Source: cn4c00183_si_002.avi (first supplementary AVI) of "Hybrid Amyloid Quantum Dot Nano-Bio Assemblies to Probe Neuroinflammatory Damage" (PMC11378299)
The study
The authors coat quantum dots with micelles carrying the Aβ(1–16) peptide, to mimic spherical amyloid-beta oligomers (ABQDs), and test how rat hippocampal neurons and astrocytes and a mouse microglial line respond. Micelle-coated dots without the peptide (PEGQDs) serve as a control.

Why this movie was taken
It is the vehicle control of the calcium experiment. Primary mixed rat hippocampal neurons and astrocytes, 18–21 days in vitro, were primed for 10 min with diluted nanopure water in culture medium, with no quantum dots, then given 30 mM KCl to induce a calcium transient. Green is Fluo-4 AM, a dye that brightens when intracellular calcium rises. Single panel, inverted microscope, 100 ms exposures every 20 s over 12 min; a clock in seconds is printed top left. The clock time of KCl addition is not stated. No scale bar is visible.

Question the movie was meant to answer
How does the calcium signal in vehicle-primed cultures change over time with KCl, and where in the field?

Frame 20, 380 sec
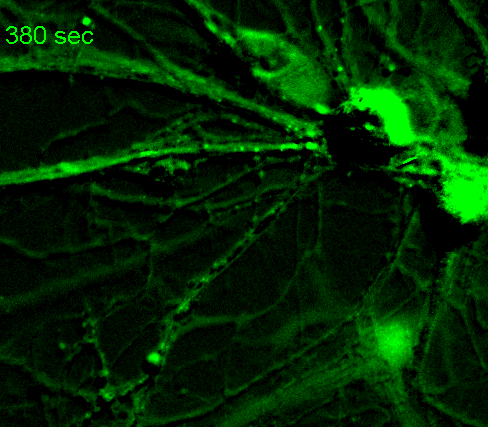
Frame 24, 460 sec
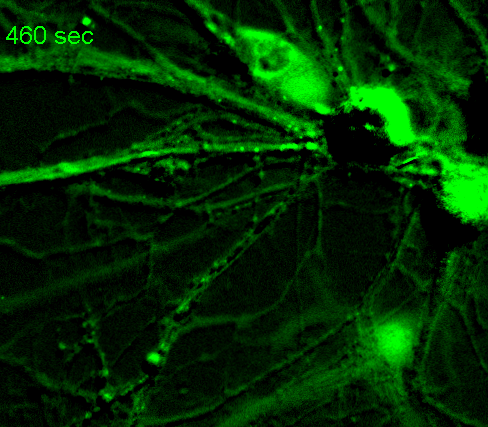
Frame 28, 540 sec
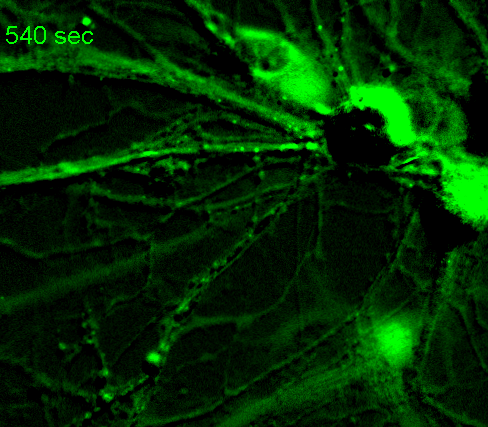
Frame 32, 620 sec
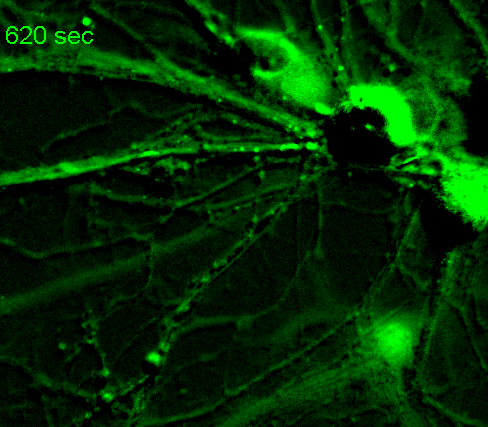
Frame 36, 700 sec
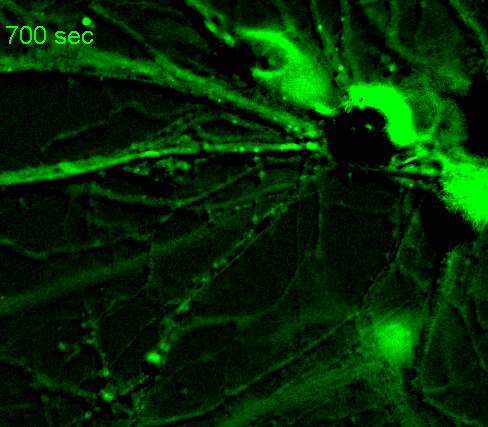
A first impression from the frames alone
One cell shows repeated slow calcium rises after the shared KCl response. Seen: after the common decline this body brightens from 380 to 420 s, dims by about 460-500 s, brightens to about 560 s, dims by 660 s, and starts up again at 700-720 s. Its outline stays put and its neighbours do not follow it. Known: store release and refilling, or repeated transmitter input, can give calcium cycles lasting minutes in astrocytes and sometimes neurons. Inference: sustained high potassium may leave a minority of cells in a slow oscillatory state that a field average would hide. Two full peaks do not establish a rhythm.

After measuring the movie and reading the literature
One flat cell pulses slowly after potassium shock
After the culture's shared calcium surge has faded, one of four measurable cell bodies in this field, with the flat sheet attached to it, brightens and dims twice about 150 seconds apart and starts a third rise; the paper's own figure shows this field as the amyloid-mimic dish, not the vehicle dish.

What cannot be tested comes first: there is no cell marker, no drug, no unstimulated movie, and the authors subtracted the mean of the first ten frames, which erases any cycling before potassium. Cause and mechanism stay open.

What is seen is solid but is one cell. When potassium is raised the whole hippocampal field lights up with calcium dye and fades by about 340 s; the published curve is nearly flat afterwards. One rounded body at the right edge is not flat. It climbs from 65 to 129 grey levels at 420 s, falls to 73 at 480-500 s, climbs to 113 at 560 s, falls to 65 at 660 s, and is at 87 and rising when the movie ends. Of four bodies that can be measured, it is the only one with two peaks above 15%; two others are saturated and cannot be scored. The body itself is unsaturated, steady to 0.2 pixel, and all four of its parts give both peaks.

The first reader saw only its brightest part. The same cycle, fainter, fills a connected sheet of about 5,700 pixels with a sharp oblique edge. That resembles one flat astrocyte, or two coupled cells; the label is inference.

Some measurements go the other way. Normalised sharpness near the patch anticorrelates with the signal, although absolute sharpness just outside to the left does not follow it. An empty region and a lower-right process correlate weakly (0.60, 0.56), so a little light is shared. A saturated mass below fluctuates slightly earlier and might be the true leader.

The other two fields lack a comparable patch, though 29 of 30 injected copies were found in each; at half size only 10 and 21 of 30. In si_003 one cell shows two peaks whose drops fall on focus jumps, so that movie is weak evidence of absence.

The larger correction is the dish. Figure 4d prints this field as ABQD-primed; si_003 and si_004 are the media and PEGQD fields. The file is very probably not the vehicle control. Amyloid peptides evoke calcium responses in astrocytes within minutes (PMC9329451), but long oligomer exposure slows their cycling (PMC7823622), and such astrocytes cycle without potassium anyway. Slow cycles about two minutes apart are known in striatal slices (PMC3893197).

The paper neither describes nor plots the cycle. It is a real example of a familiar behaviour; the label conflict matters more to anyone reusing the movie.

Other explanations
1. Drift or focus swing: for, normalised sharpness anticorrelates in two boxes; against, shift <=0.2 px, fixed outline, absolute sharpness outside the patch to the left unchanged in step (-0.12, -0.22), adjacent body does not follow. ~4%.
2. Scattered light: for, weak shared component in empty field and lower-right process; against, the round body lying between crescent and target does not follow, and the pulsing has a sharp oblique edge. ~4% as the main cause.
3. Lamp, exposure or display scaling: would be field-wide; left soma anticorrelated. ~1%.
4. The saturated lower-right mass is the leading cell and this patch is coupled to it: small in-step, slightly early fluctuations; cannot be measured. ~25%.
5. Neuron with repeated synaptic input: flat sheet argues against, no marker. ~25%.
6. Amyloid-mimic effect: allowed by Figure 4d, and no comparable patch in the two control fields; but one field each, and Abeta(1-16) lacks the 25-35 region used elsewhere. ~20%.
7. Osmotic, dilution or light-injury response after adding 1 mL: not excluded, ~10-15%.
8. Spontaneous cycling unrelated to KCl: not excluded, ~35%.
(4-8 overlap and do not sum.)

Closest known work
Nearest opened: PMC3893197, spontaneous slow calcium oscillations in striatal neurons and astrocytes, mGluR5-dependent; one reported mean rate ~7.6 mHz (about one per 130 s). Same: repeated slow events at a similar interval. Differs: acute slice, no KCl, median event 18 s in putative neurons, about 5% over a minute.
PMC7823622 (opened): cultured rat cortical astrocytes cycle spontaneously; 48 h of Abeta1-42 oligomers REDUCES the frequency, which counts against a simple amyloid-promotes-cycling reading. Differs: pure cortical culture, long exposure.
PMC9329451 (opened): Abeta1-42 or 25-35 evokes calcium responses in astrocytes, not neurons, after 5-10 min in co-culture. Differs: peptide, no KCl.
PMC8581622 (opened): model of Abeta-driven astrocyte oscillation. Differs: simulation.
PMC10060658 (opened): electrically evoked astrocyte signals, 100-600 Hz; different timescale.
PMC3485305 (not opened, abstract): model in which spontaneous oscillations rest on store release. PMC6741151 and PMC2770604 could not be opened.
Left as new: only the setting, one patch cycling under 30 mM KCl in a dish that Figure 4 labels ABQD.

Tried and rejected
Drift and focus, saturation and clipping, repeated frames, field-wide brightness. Travelling wave: lags ordered in space but below sampling, not claimed. Cycling in other bodies: main 0 of the other 3 measurable; si_004 0 of 4 at 15%; si_003 one ambiguous cell tied to focus jumps. Pre-KCl cycling: untestable. 'Neighbours do not follow': rejected in part. 'Vehicle' label: rejected on Figure 4.

